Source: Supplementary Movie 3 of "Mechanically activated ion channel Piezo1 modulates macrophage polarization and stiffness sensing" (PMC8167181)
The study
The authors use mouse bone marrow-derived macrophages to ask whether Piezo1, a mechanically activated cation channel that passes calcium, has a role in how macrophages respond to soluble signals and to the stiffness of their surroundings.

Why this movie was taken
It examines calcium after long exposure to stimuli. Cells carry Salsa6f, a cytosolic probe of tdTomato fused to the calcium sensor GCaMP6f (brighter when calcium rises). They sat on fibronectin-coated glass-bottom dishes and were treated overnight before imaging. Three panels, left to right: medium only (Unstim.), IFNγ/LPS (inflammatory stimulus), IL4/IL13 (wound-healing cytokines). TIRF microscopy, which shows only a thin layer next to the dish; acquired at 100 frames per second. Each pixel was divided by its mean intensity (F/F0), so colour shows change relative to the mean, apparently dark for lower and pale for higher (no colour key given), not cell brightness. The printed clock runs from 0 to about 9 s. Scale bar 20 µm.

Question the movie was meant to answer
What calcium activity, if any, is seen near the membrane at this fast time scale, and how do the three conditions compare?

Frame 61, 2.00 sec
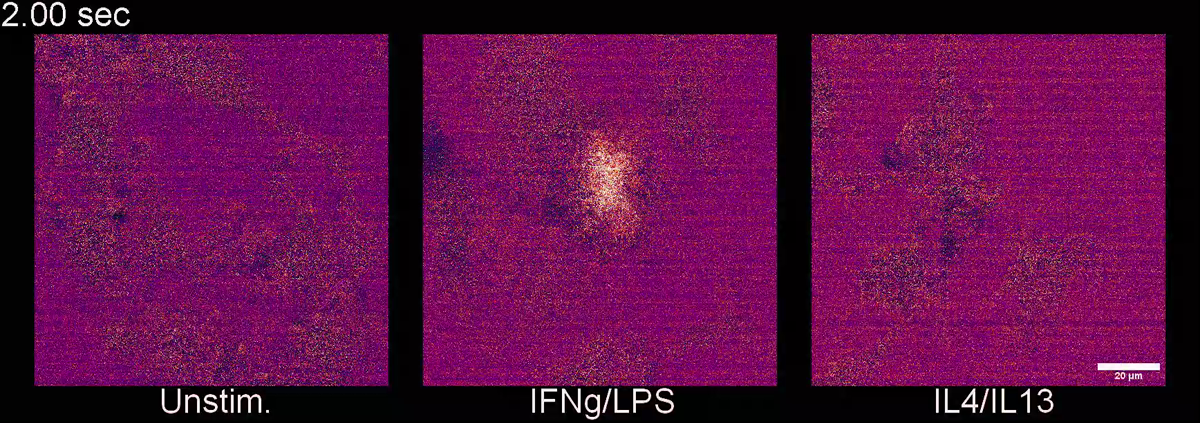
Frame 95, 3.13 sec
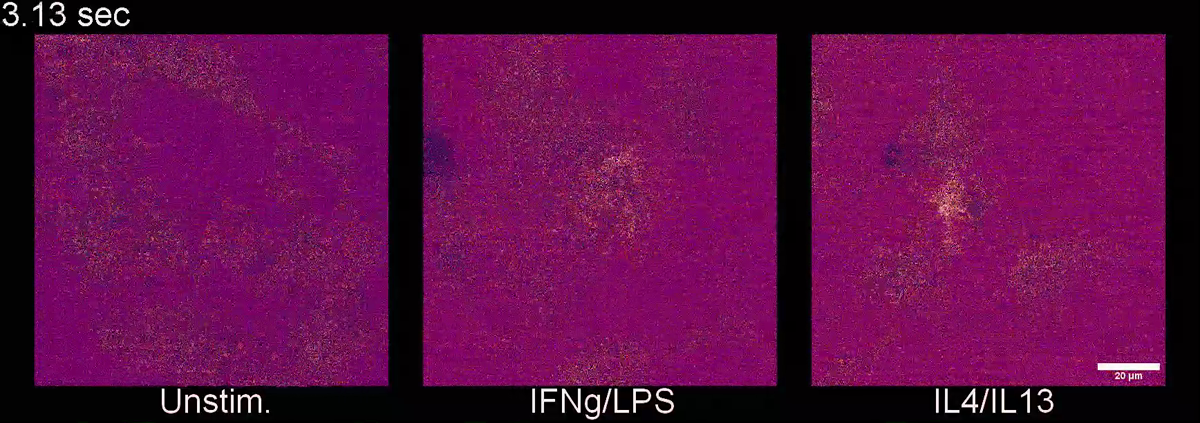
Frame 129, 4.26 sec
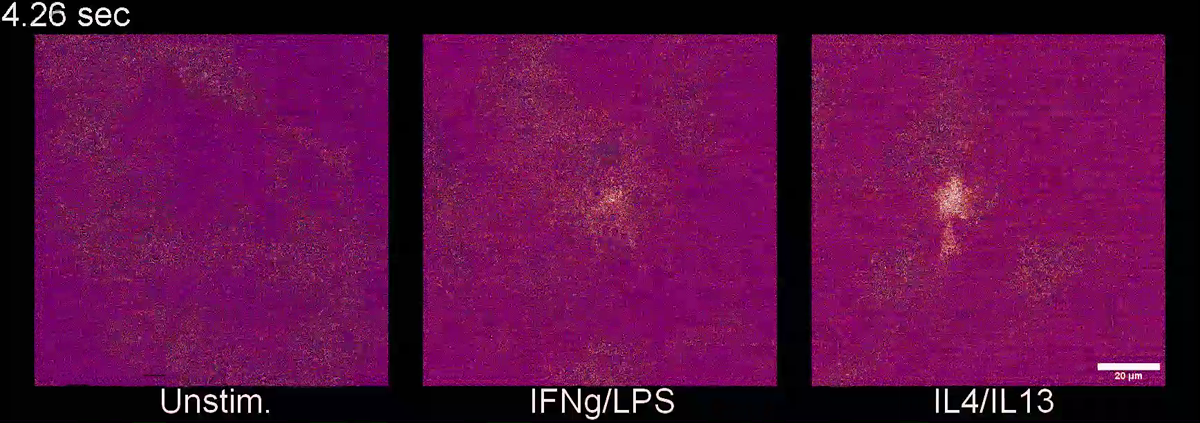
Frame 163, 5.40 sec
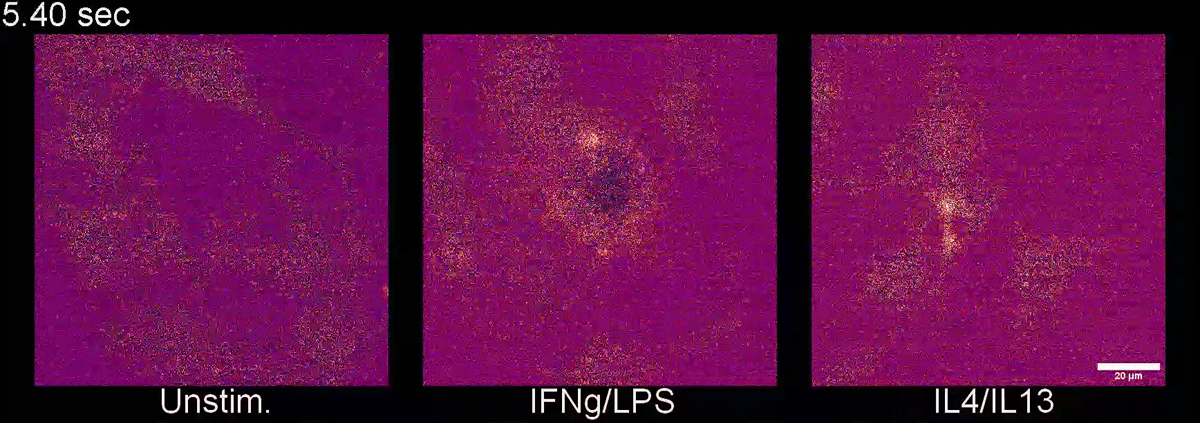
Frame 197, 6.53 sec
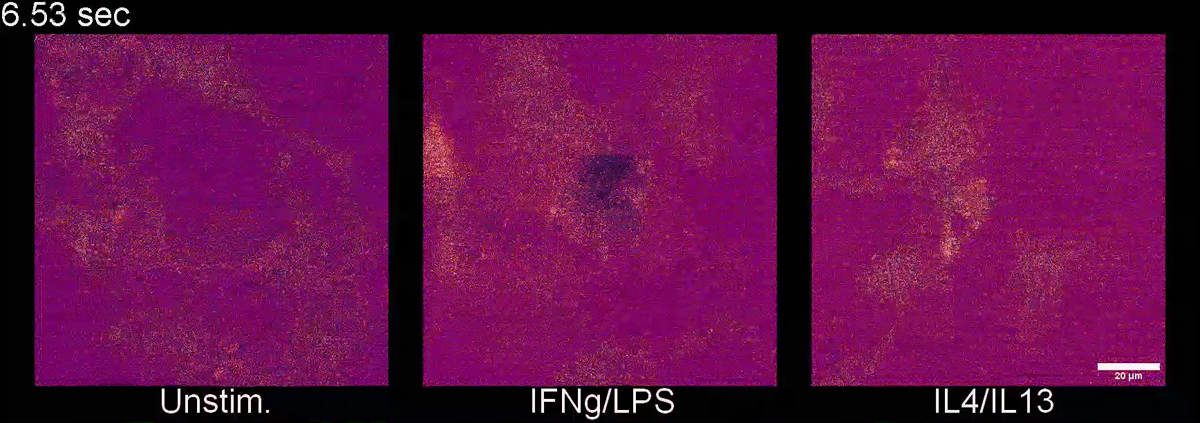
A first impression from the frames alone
Near-regular beat of about 1.2 to 1.5 s on the printed clock, ending abruptly. Seen: the central region recovers toward its mean by about 1.5 to 1.8 s, dips, then peaks near 3.0, 4.45, 5.9 and 7.1 s, so successive intervals are about 1.3, 1.45, 1.45 and 1.2 s. The second main peak is strongest and later ones are weaker. A further beat would fall near 8.4 s, but the cell is then well below its mean, in much the same shape as at the start. Established: store-driven calcium oscillations in non-excitable cells usually have periods of many seconds to minutes. Inference: this could be a short bout of fast near-membrane pacing, a mechanical cycle such as ruffling or contraction that gates calcium entry, or a pure height oscillation. If every frame was acquired at 100 per second, the true period would be only about 0.4 s, which makes a classical store oscillation less likely. Four or five cycles in one cell cannot establish periodicity.

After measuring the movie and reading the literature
Possible 1.4-second beat in one macrophage, unproven
Part of one IL4/IL13-treated macrophage brightened in four almost evenly spaced pulses about 1.5 seconds apart that were partly shared across the region, but they faded gradually rather than stopping abruptly, and four pulses in one cell cannot separate a rhythm from a chance run of known local flickers.

Four things needed to decide this are missing: a red-channel trace, raw 100 Hz frames, a second fast IL4/IL13 recording, and a calcium-free or myosin-inhibited case. What follows concerns one cell, four clear pulses and three intervals.

The pulses are real. The active area peaks at 3.00, 4.57, 5.87 and 7.40 s, spaced 1.57, 1.30 and 1.53 s. In 20 of 30 analysis settings the same four peaks appear with similar regularity; in the other 10, peaks are lost or added. Other cells follow at only 4-12% of the amplitude, so lamp or focus changes cannot explain them, and the codec cycle is 2 s.

Parts of the description fail. The 'active macrophage' is the lower, brightest part of a larger cell (Fig. 2i). The bout declines over about 1.5 s with a weak later bump, and the last frames are shallower than, and only moderately like, the first. The pulses also differ in place: the third is centred in the right lobe and the fourth is diffuse.

Is it a rhythm? Chance models give spacing this even in about 1-4% of cases, before allowing for choosing the pattern by eye. The spectrum is ordinary (p 0.56). Only 7 of 30 small patches are regular and 1 of 30 shows all five proposed beats, against 14 of 30 with at least four.

I first thought separate sites had simply summed. A further test contradicts that: patches at least 8 µm apart correlate at 0.44, far above shifted traces. The region shares its pulses, most strongly before 5.3 s. That fits calcium spreading through the region, or a change in height or contact, and leaves true pacing possible.

The IFNγ/LPS cell is active but irregular, and the two other movies opened are too slow. The true period is probably near 1.4 s, not 0.4 s, since the paper plots these recordings over 10 s and the decays are as fast as about 0.1 s; that is inference.

My reading is one regional burst of flickers with chance near-even spacing, at about one in two. The paper maps flickers on this cell, plots traces that do not display the four peaks, and says nothing of timing; its slow confocal Supplementary Fig. 8 cannot test it. The nearest work is Piezo1 flickers at traction sites. Only the spacing would be new, and it is unproven.

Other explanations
1. True short quasi-periodic bout of near-membrane calcium entry (about 0.2). For: CV 0.10 or less in 20 of 30 settings, pulses shared between distant patches, pCV 0.007 and 0.021 at centre and top. Against: 3-4 intervals in 1 cell, selected after viewing; stem and lobe irregular; patch CV median 0.26.

2. Membrane height or contact change in the TIRF layer, with or without calcium (about 0.25, raised because the pulses are shared). For: brightest contact area with a leg-like stem; 82% of variance is one spatial mode; far-patch correlation. Calcium spreading through the region would give the same. Against: sharp 0.1 s local transients. The decisive red-channel test cannot be run: the 561 nm laser was used but no red TIRF trace is shown in Fig. 2i-k.

3. Illumination, stage or focus oscillation (about 0.03). Other cells and the same cell's upper body co-vary (r up to 0.61) but at 4-12% of the amplitude, background 3%. They also share a slow upward ramp (a check plot; Fig. 2j).

4. Compression (about 0.02): cycle is 2 s, not 1.4 s.

5. Store-driven oscillation: unlikely at this period (established knowledge), not tested.

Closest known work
Nearest opened: PMC6685976, Ellefsen 2019 (passages): TIRF Piezo1-dependent flickers in fibroblasts and neural stem cells at traction hotspots, reduced by ML-7, with a proposed MLCK-myosin-Piezo1 feed-forward loop. Same: method and local near-membrane events. Differs: not macrophages; passages read give frequency, not a beat. Left as new: only the near-even spacing of four pulses in one macrophage, unproven.

PMC8167181 (source, opened): same cell and events, counted as flickers.

PMC10202956 (passages): podosome oscillations in dendritic cells and macrophages, periods of several minutes, about 100-fold slower.

PMC13171100 (passages): meningeal macrophages in vivo, dominant frequency 0.01 Hz; signals handled at about 1 Hz, so a 0.7 Hz beat would not be resolved.

Abstracts only, not opened: PMC5802837 (podosome oscillation), PMC13206805 (repetitive macrophage calcium transients in fish wounds), PMC5747524 and PMC5747518 (Salsa6f in T cells).

No report of a 1-2 s near-membrane calcium beat in macrophages surfaced in nine abstract-level searches; weak evidence of absence.

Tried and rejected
Independent sites adding up by chance: my own first reading, rejected because distant patches are correlated. Abrupt ending: rejected. Separate small macrophage: rejected. Light or focus oscillation: rejected on amplitude. Codec cycle: rejected as the cause, though it may sharpen the 4.0 s step. Magma and plasma tables fit worse than inferno (its magma variance map was superseded). Steady spread along the cell: not consistent. Matching movie peaks to Fig. 2j: no clear match. Slow confocal movies as controls: too slow.

